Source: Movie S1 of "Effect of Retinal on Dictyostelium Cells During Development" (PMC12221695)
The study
The authors add retinal (the aldehyde form of vitamin A, the light-absorbing cofactor of rhodopsins) to the social amoeba Dictyostelium discoideum, in whose genome no rhodopsin has been found, and examine cell shape, actin, development and cAMP signalling.

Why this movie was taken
It is the live actin recording that goes with still phase-contrast images of cells given retinal. Wild-type-background AX2 cells in liquid express LifeAct14-mScarletI, a red fluorescent marker that binds F-actin, shown here in greyscale (brighter means more label). All-trans-retinal was added at 40 µM and the cells were then filmed in time-lapse with a spinning-disk confocal (20x objective, about 22 °C, dark room). There is a single panel with many cells and no untreated control in the frame. The printed clock runs from 00:00 to 20:00 (taken as min:s, time after retinal addition), 41 frames, so about 30 s apart. Scale bar 50 µm. The starvation time before filming is not stated for this movie.

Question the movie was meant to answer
Does the F-actin distribution or the shape of the cells change over 20 min after retinal is added, and if so, how and when?

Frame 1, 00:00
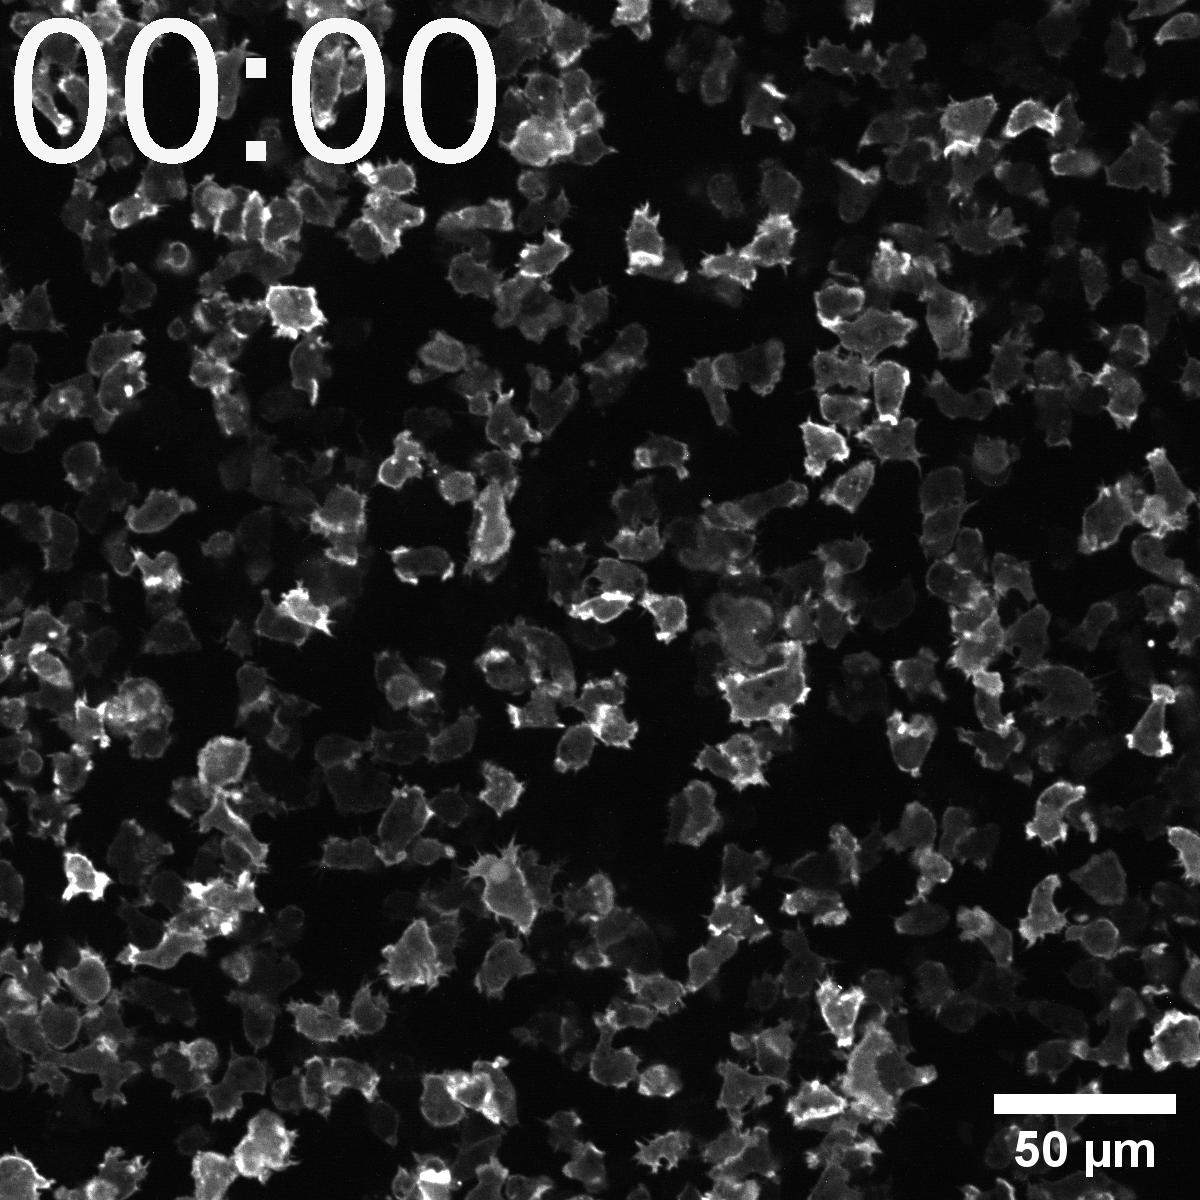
These are Dictyostelium amoebae, single cells that crawl by continually rebuilding the actin cortex beneath their membrane. From other work, Arp2/3-branched actin pushes out pseudopods and feeding cups, formin and VASP build the thin filopodia, and myosin II contracts the rear and sides. LifeAct binds filaments reversibly, so the marker is concentrated where F-actin is dense, over a dim cytosolic pool of unbound probe. The experiment asks whether retinal, a reactive and membrane-permeable aldehyde, disturbs this machinery in a cell with no known rhodopsin to receive it.

At the start the cortex looks active and uneven. Most cells are angular or elongated, with a thin F-actin rim, brighter patches at corners, ends and ruffled edges, and many fine filopodia-like spikes. Such local enrichment suggests that protrusions are being assembled at particular sites, although one frame cannot show movement. Some cells touch in small clumps, but they do not form head-to-tail streams, so nothing here fixes their developmental stage. Overall brightness differs greatly between neighbours, probably through differences in expression and focal height, so each cell is best compared with itself. Because the clock starts at retinal addition, this is the nearest thing to a baseline, not a true untreated control.

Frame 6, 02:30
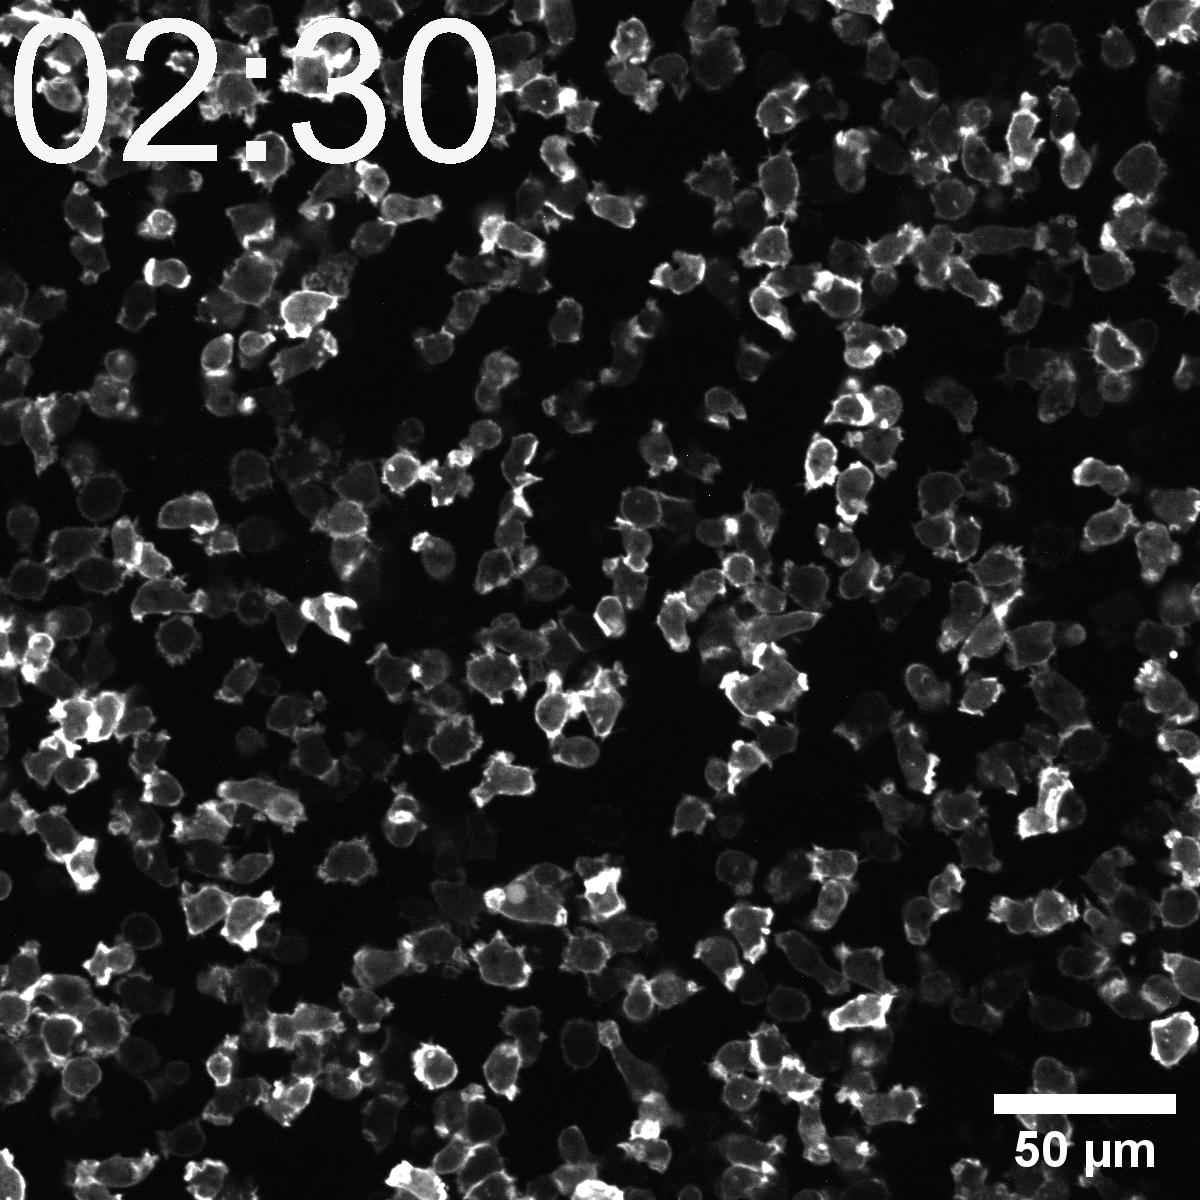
Many of the amoebae go through a fast, nearly synchronous cortical response and then repolarise. By 00:30 many angular cells have pulled in to rounder outlines (typical width-to-length ratio up from about 0.65 to 0.79), with a brighter and more continuous F-actin rim, as if filaments were assembling around the whole cortex while protrusions withdrew. Short spikes persist. From about 01:00 to 01:30 the even rim breaks up again, and by 02:30 the cells are as elongated as at the start (about 0.66), many with dense F-actin crescents or caps at one end or side. Throughout they keep crawling, shifting about 2 µm every 30 s.

This sequence resembles the "cringe", the transient rounding and actin remodelling that Dictyostelium shows after cAMP; DIF-1 produces a similar cortical shell lasting 1 to 2 min (PMC3315007). Whether retinal engages such a pathway is a guess, and solvent or fluid shear during addition could also trigger it. The opening frame is less sharp, so a lower optical section, cutting the spiky base of the cells, could account for part of the first change. It does not explain the return to angular shapes, which happens while the cells stay equally sharp. Actin remodelling therefore continues, with no lasting arrest so far.

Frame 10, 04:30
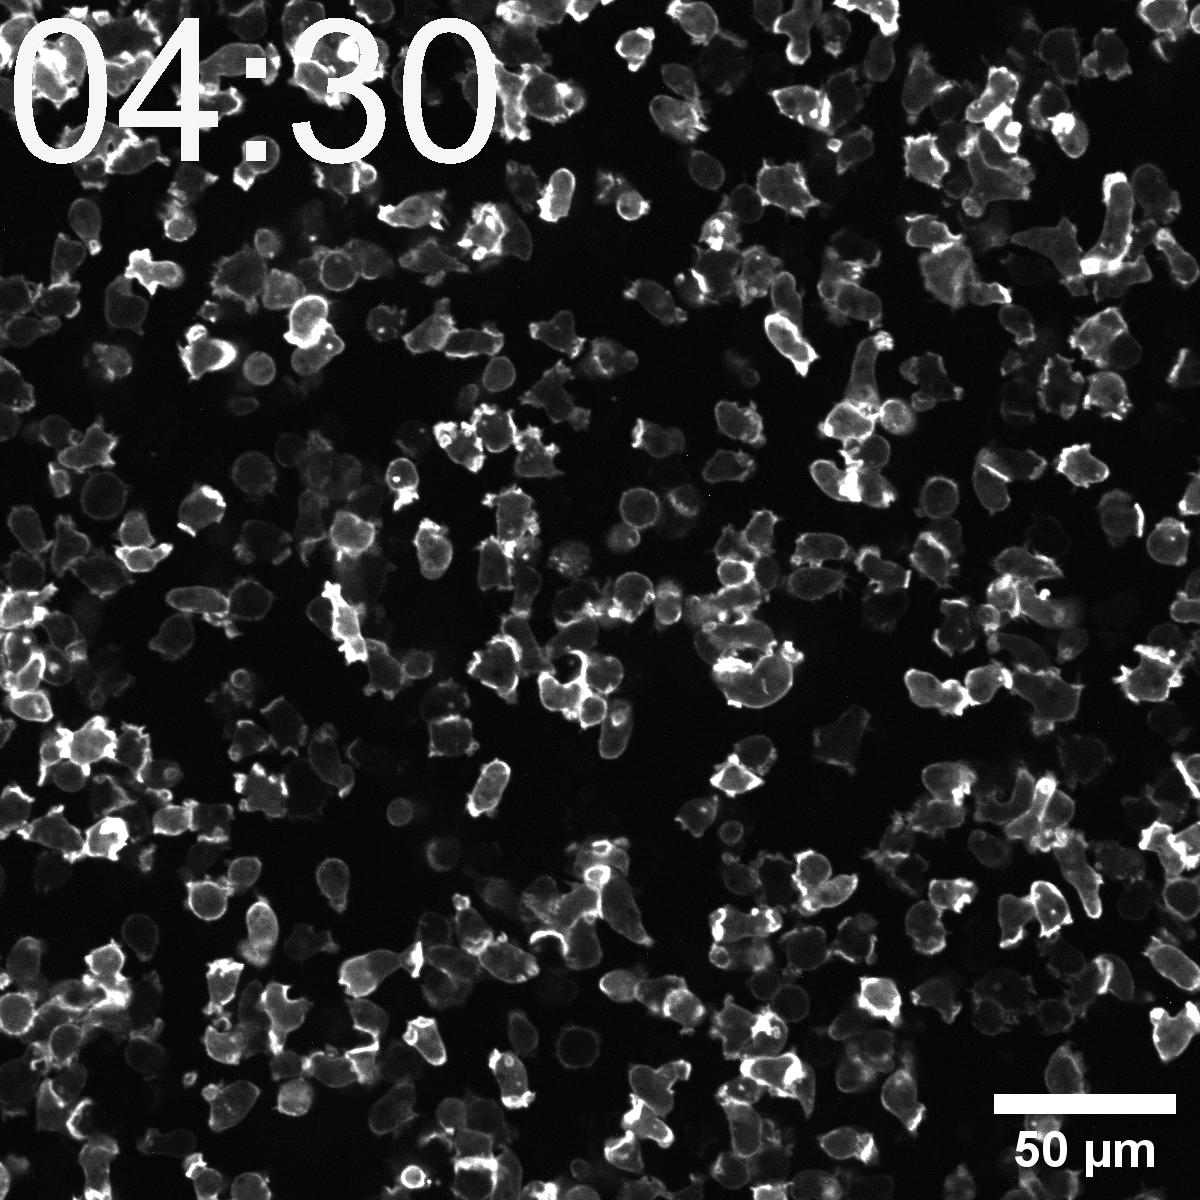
The amoebae have left the shared response behind and are remodelling their cortex locally, each on its own schedule. F-actin now concentrates in crescents, broad caps and concave cups, while the rest of the same cell often keeps only a thin, smooth rim. These patches are short-lived: one cell in a touching pair builds a dense band along one side by 03:30, carries it as a cup at one end at 04:00, and has largely lost it by 04:30, leaving a smooth, elongated body. Such turnover within about a minute means that filaments are still being both assembled and dismantled.

Curved caps are probably Arp2/3-driven pseudopods or macropinocytic cups, which AX2 cells make readily, though no engulfment can be followed here. Some spiky cells become smooth ovals, such as one that loses its spikes by 04:30, and a few smooth, round cells are present, but many neighbours remain spiky or angular. This mixture shows no uniform actin loss or population-wide rounding yet, and without a control it cannot be assigned to retinal.

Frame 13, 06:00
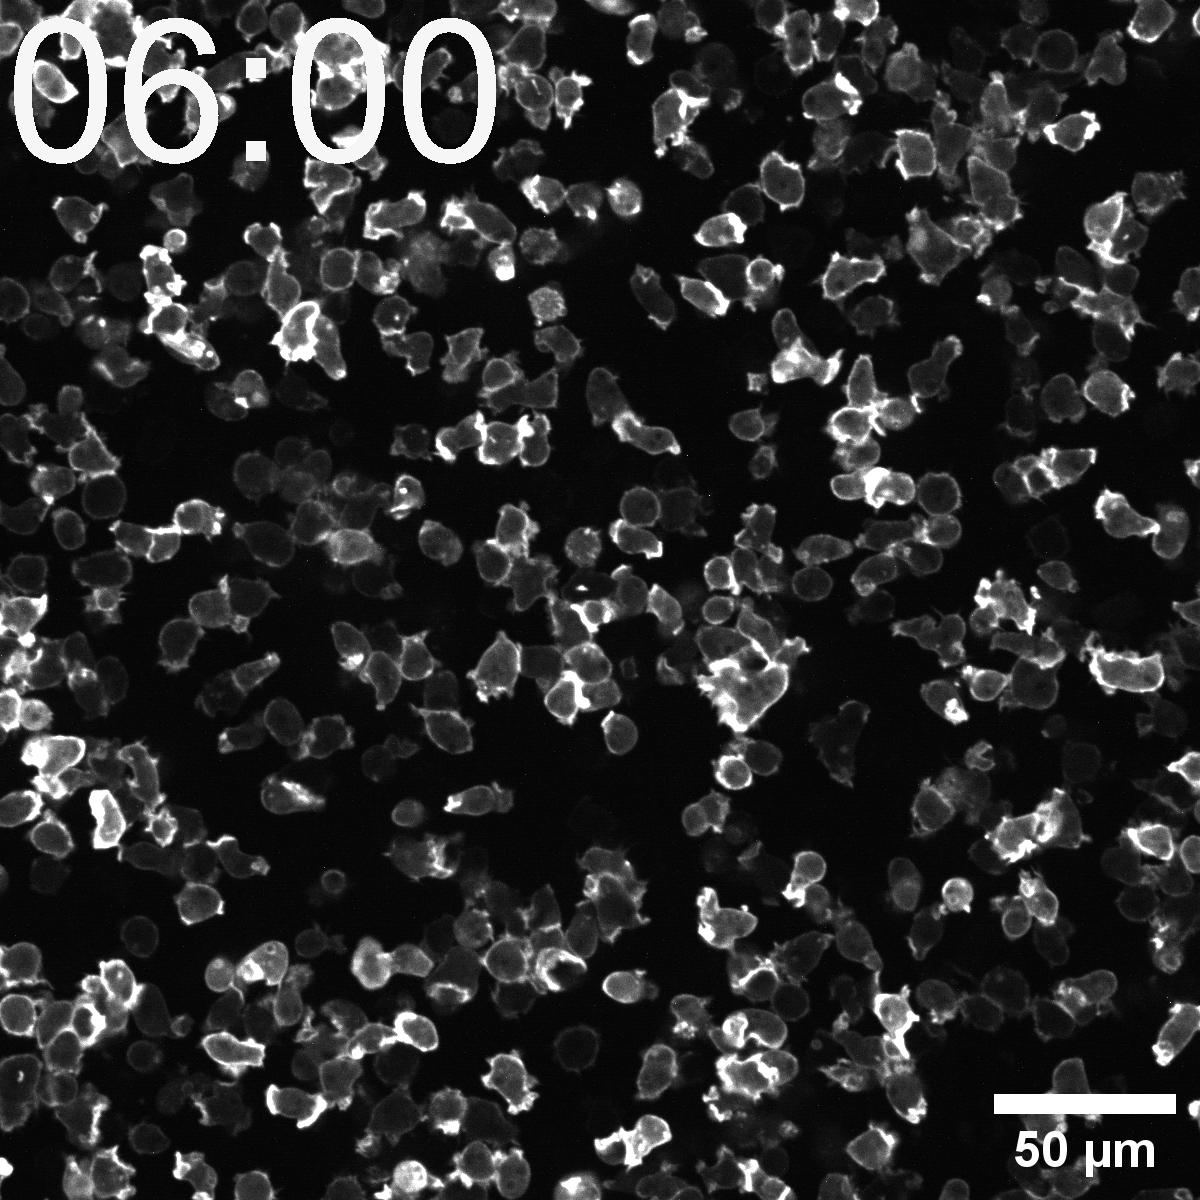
The amoebae continue to crawl and to build and dismantle F-actin locally, with no second shared response. One cell loses the cap at its corner and becomes a smooth oval by 05:30, then has a bright, spiky edge again at 06:00, so a smooth outline can be a pause between protrusions rather than a lasting loss of cortical activity. Another small cell keeps a dense end cap through 05:30 and loses most of it by 06:00, while a compact internal spot persists, so that spot is probably not part of the rapidly exchanging cortex.

An unusually large cell curves around a rounded cavity that also borders its neighbours through 05:30. By 06:00 the cell is angular with a dense, jagged margin and the cavity is flattened but still open, edged by F-actin. This may be a large macropinocytic or phagocytic cup narrowing, or only a gap held between touching cells; uptake is not shown. Several round cells keep thin, even rims and barely move, but actively ruffling neighbours show that any inhibition is not yet general.

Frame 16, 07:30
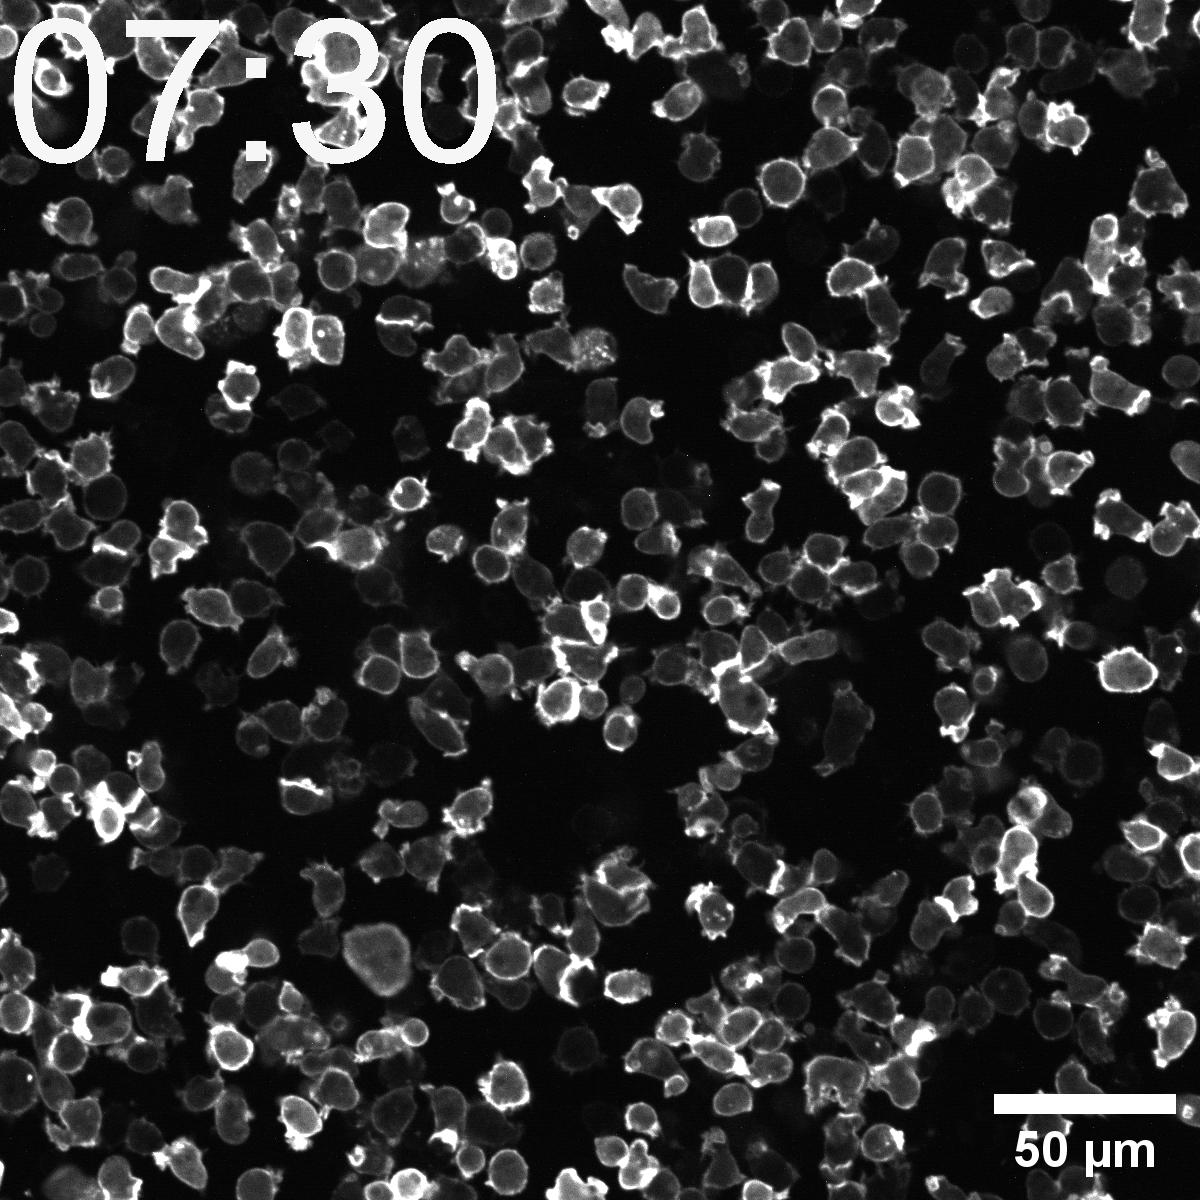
The amoebae begin to slow down, and F-actin starts to spread more evenly around the cortex before most cells change shape. The typical shift of a cell over 30 s falls from about 2 µm at 06:00 to 1.2 µm by 07:30, while only about a tenth of the cells are near-circular, as before. Individual cells do pull in: a strongly labelled elongated cell with thick, jagged ends becomes a smoother oval with a nearly continuous rim by 07:30, and in a touching pair one cell loses its dense F-actin ring while its long partner shortens and rounds. This suggests that directed protrusion is weakening first, with cortical tension then free to round the cell, though rounding also occurs between normal protrusive bouts. Another cell gathers a broad cap by 07:00, then splits it into several edge patches, so turnover continues.

The large cell's cavity stays open at 06:30 and is gone by 07:00, and its body contracts and rounds by 07:30. Another cell spreads from about 240 to 310 µm² in section as its rim fades into an even signal. Its total label hardly changes, so it has probably flattened in the optical section rather than leaked probe.

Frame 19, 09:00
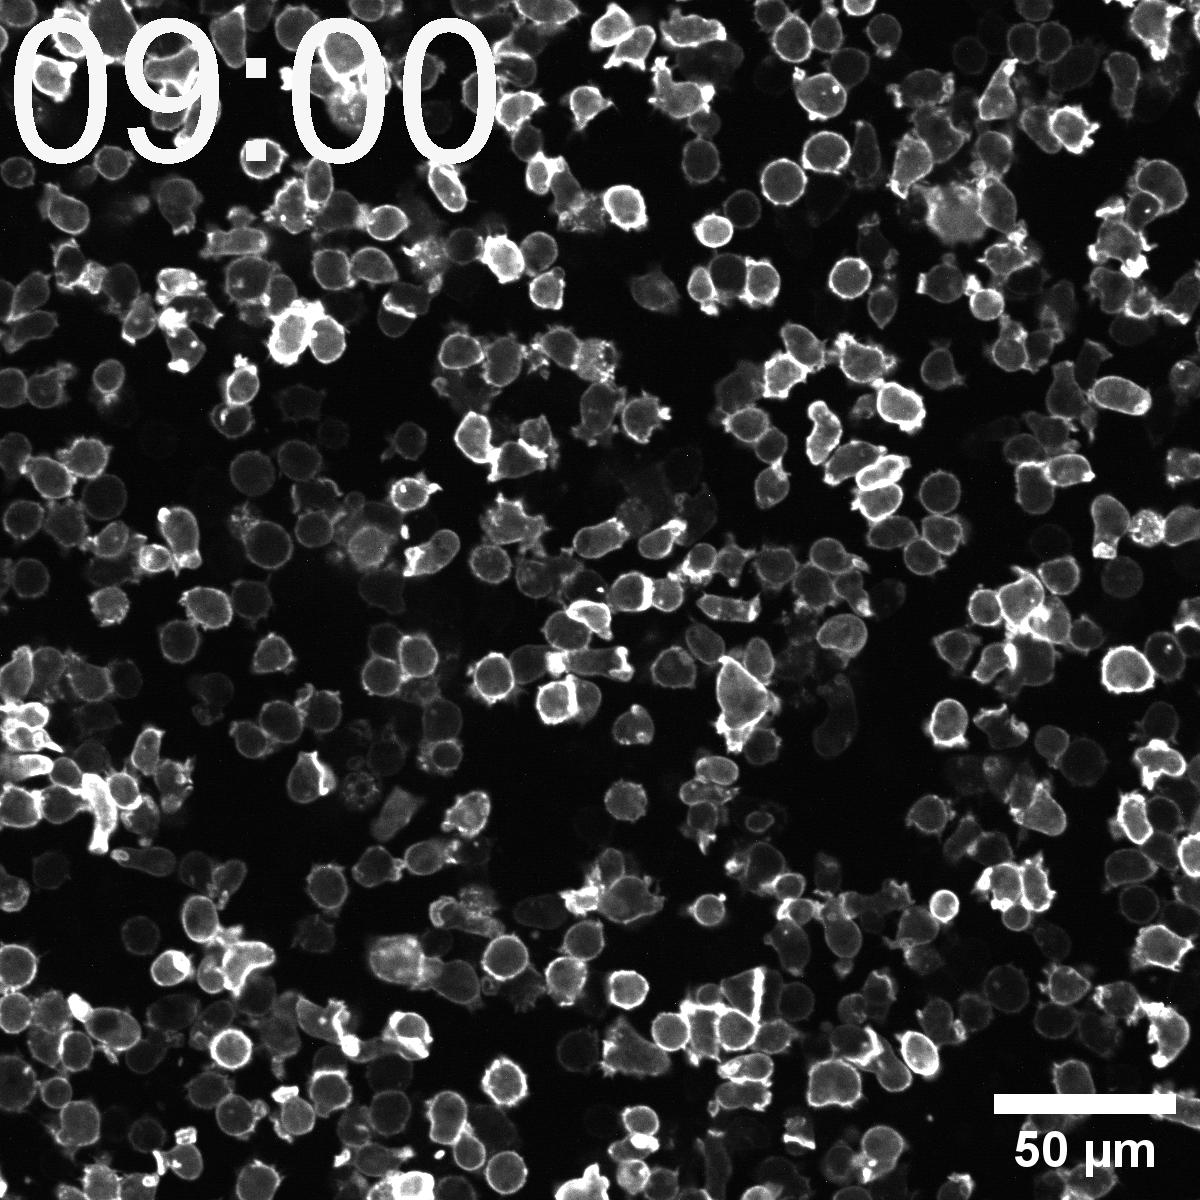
More of the amoebae now withdraw their protrusions and round up as crawling goes on slowing, and an individual cell can make the switch quickly. About a quarter are near-circular by 09:00, against a tenth at 07:30, and the typical shift has fallen to about 0.9 µm in 30 s, less than half the early value. One isolated cell still carries dense, jagged F-actin patches at 08:30 but is a small, smooth sphere with a thin, continuous rim by 09:00. Another goes from angular to nearly oval over the same 30 s. Because the rim remains, these cells have probably lost localised assembly at protrusions while keeping a contractile cortex. Rounding is still not universal: one large cell becomes triangular with a dense apex, and a cell in a clump extends a small patch into a long, straight F-actin band.

A few cells follow a different course. A spiky, rimmed cell becomes broad and diffuse by 08:00, then fades, and the broad cell noted earlier loses its sharp outline. The broad cell still held its full label at 08:00, so flattening, overlap with neighbours or a change in height explains it better than membrane damage. Whether retinal causes any of this remains unproven.

